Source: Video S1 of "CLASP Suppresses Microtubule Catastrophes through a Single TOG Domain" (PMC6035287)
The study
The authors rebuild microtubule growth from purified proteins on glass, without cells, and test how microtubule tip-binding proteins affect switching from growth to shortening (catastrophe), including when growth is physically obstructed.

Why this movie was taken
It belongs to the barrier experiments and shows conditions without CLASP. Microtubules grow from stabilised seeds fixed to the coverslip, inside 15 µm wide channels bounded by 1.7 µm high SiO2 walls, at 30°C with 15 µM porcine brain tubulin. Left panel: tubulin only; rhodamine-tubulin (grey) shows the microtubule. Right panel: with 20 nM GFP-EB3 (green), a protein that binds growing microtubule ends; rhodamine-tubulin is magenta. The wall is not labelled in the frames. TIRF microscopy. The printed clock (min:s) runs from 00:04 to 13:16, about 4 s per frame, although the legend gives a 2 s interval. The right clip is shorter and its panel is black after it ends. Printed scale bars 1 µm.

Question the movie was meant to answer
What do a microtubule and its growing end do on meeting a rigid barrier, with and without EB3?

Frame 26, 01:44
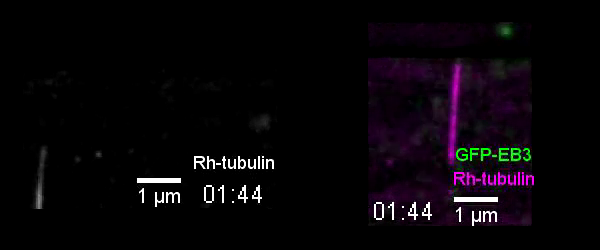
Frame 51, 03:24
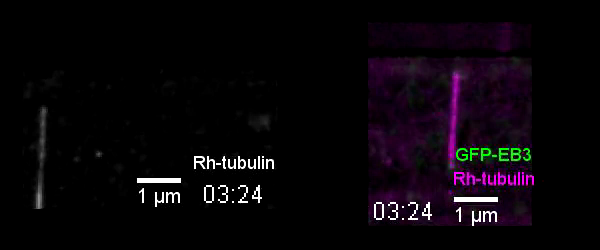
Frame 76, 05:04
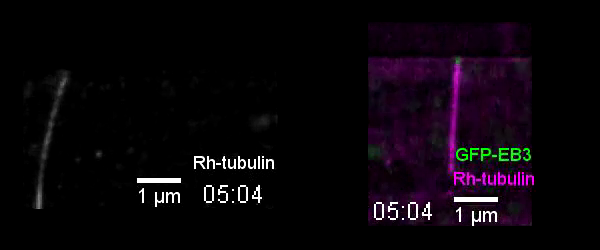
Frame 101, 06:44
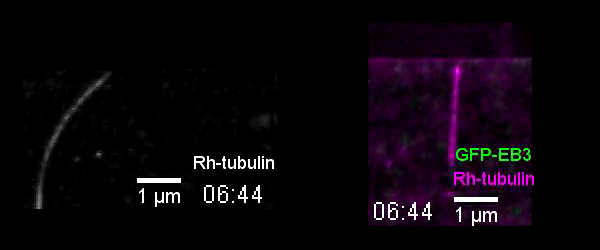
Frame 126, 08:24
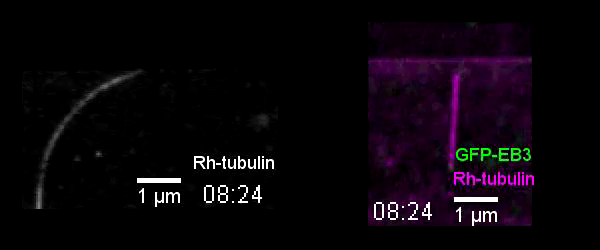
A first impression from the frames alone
An end without visible EB3 stays extended for about a minute near the wall, at times seemingly short of it, before dropping to the seed-like stop. Frames: from about 05:08 to 06:04 the end carries almost no GFP-EB3 yet stays extended, and it reaches the usual stop only at 06:08. At 05:40 and 06:04 its tip looks slightly withdrawn from the wall but still beyond the stop; 03:04 and 06:44 look similar. Knowledge: EB3 marks the nucleotide-dependent cap, and uncapped ends normally depolymerise quickly. Inference: there may be a metastable paused end, held by a few remaining cap subunits, by very slow addition, or by a partial catastrophe that left some protofilaments. If the tip has truly left the wall, steric blocking alone cannot explain the wait. The offset is about 0.1 µm, near the measurement limit.

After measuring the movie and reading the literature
Nearly bare microtubule end holds before collapsing
In one of six growth episodes that ended in collapse near a wall, a microtubule end that had lost nearly all of the protein marking its protective cap kept its length for almost a minute before collapsing within one 4-second frame.

What cannot be settled comes first. The supplied movies contain one microtubule with EB3 alone at a wall, in compressed, display-scaled video. There is no open-channel control, no raw EB3 signal and no channel registration. Cause and mechanism are therefore untested.

What is seen is clear. A growing end carries a nucleotide-dependent cap, marked here by GFP-EB3. In 1 of 6 episodes that ended in collapse, EB3 faded yet the tubulin end stayed put: in frames 79-91 it sat 114 ± 4 nm beyond its usual stop, with slope -0.1 ± 0.2 nm/s, then fell back within one 4 s frame. EB3 was below 10% of peak from frame 78, 56 s in all, and averaged 1.7% over frames 81-91. The region was updating and the wall was steady.

The other five holds were shorter: 24, 20, 12, 4 and 4 s below 20% of peak, or 20, 8, 8, 4 and 0 s below 10%. One retained about 8-14% EB3. In a single instance, frames 19-21, a dim end regained a comet. The Fig. 5B kymograph shows, by eye, similar extensions of half a minute.

The claim that the tip had left the wall is not established. Green contaminates the red fits in comet frames. Against EB-dim frames, the raw setback of 63 ± 9 nm shrinks to 30-45 nm at most once drift is considered, well below a native pixel. A remnant of few protofilaments is neither supported nor excluded: the tubulin ratio fits a full end in this dwell (0.40 against 0.42), but misses expectation in other periods.

The likeliest account is an ordinary stall with a residual cap too small to see. EB loss before catastrophe is established on free microtubules, and paused ends without EB3 are known with KIF21B. The paper's own catastrophe frequency implies a mean stall near 32 s; with exponential waits, one long stall in six is unremarkable. Against this, after tubulin washout ends creep at 26 nm/s and collapse after 7.3 s on average, at 15-30% of EB sites, so 56 s without creep at about 2% is long. But free tubulin was present here, dark greens are clipped, a faint green patch at the wall lies within background range, and sticking is not excluded.

The source paper defines stalling, plots catastrophe frequency and displays a similar kymograph, but I found no measured EB-dim dwell. What remains new is one timed example. Dwell statistics from raw data, at walls and in open channel, would decide whether it is more.

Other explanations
1. End physically held by wall foot, surface or a local defect: about 15%. For: dim ends stop at similar extensions (about 5-7 px). Against: the wall itself already sets the length, and release is abrupt. Not tested.
2. Special stable end (GTP-like island, locked or partly collapsed end): about 10%. For: no creep; possible setback up to about 30-45 nm. Against: no discrete intermediate lengths resolved, no clear tubulin deficit; but the tubulin ratio test is weak (other dim periods miss expectation both ways).
3. EB3 present but hidden by display clipping or compression: about 8%. For: green clipped at zero in most background pixels; faint wall-strip patch, and 81-91 mean slightly above zero. Against: patch within background range and last frames at zero. This overlaps the best explanation, which also needs unseen cap sites. Bleaching is unlikely, since bright comets return.
4. Frozen video blocks: about 2%. Tip-region change 4-10 per frame, lattice 4-9, background 4-9 during the dwell, so the region was updating.

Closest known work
Nearest: PMC3368265 (opened by passages): Mal3-GFP comets decay several seconds before catastrophe on free microtubules (62 events). Same: EB lost before collapse. Differs: no wall, seconds rather than a minute.
PMC4829430 (opened by passages): washout, 7.3 s mean delay, 26 nm/s slow shrinkage, catastrophe at 15-30% of EB sites. Same: EB decay then collapse. Differs: no free tubulin, no wall, end creeps.
PMC5383399 (opened by passages): KIF21B pauses recognised by loss of mCherry-EB3; cites reduced comets within about 40 s of catastrophe. Same: held end without EB3. Differs: a pausing motor.
PMC6035287 (source, opened): stalling with EB3; Fig. 5B already shows a similar EB-poor stall.
PMC7018511 (opened by passages): EB region and GTP cap coincide; no barrier.
Left as new: only the measured length of one EB-dim hold at a wall. From memory, a lead and not a test: a Dogterom-group study (Kok et al.) of EB3 and the cap during stalled growth; searches did not return it, and if it is as recalled even this may be known.

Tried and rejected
Frozen video blocks (rejected). Drift as cause of the plateau (wall edge 57.2-57.6 through frames 77-92, lattice shift within 0.5 px; rejected for the plateau, but drift weakens comparison between episodes). Distance from the most wall-ward red fit (rejected: green contaminates red). Missing-protofilament test from tubulin ratio (inconclusive). CLASP movies as absence control (not valid). 
NOT RUN OR NOT POSSIBLE: raw-data EB3 quantification; channel registration; dwell times in open channel or without a wall; a placebo distribution for the EB3 residual; matching dwell test in more microtubules (only one EB3-alone microtubule is supplied). The Fig. 5B durations were judged by eye.

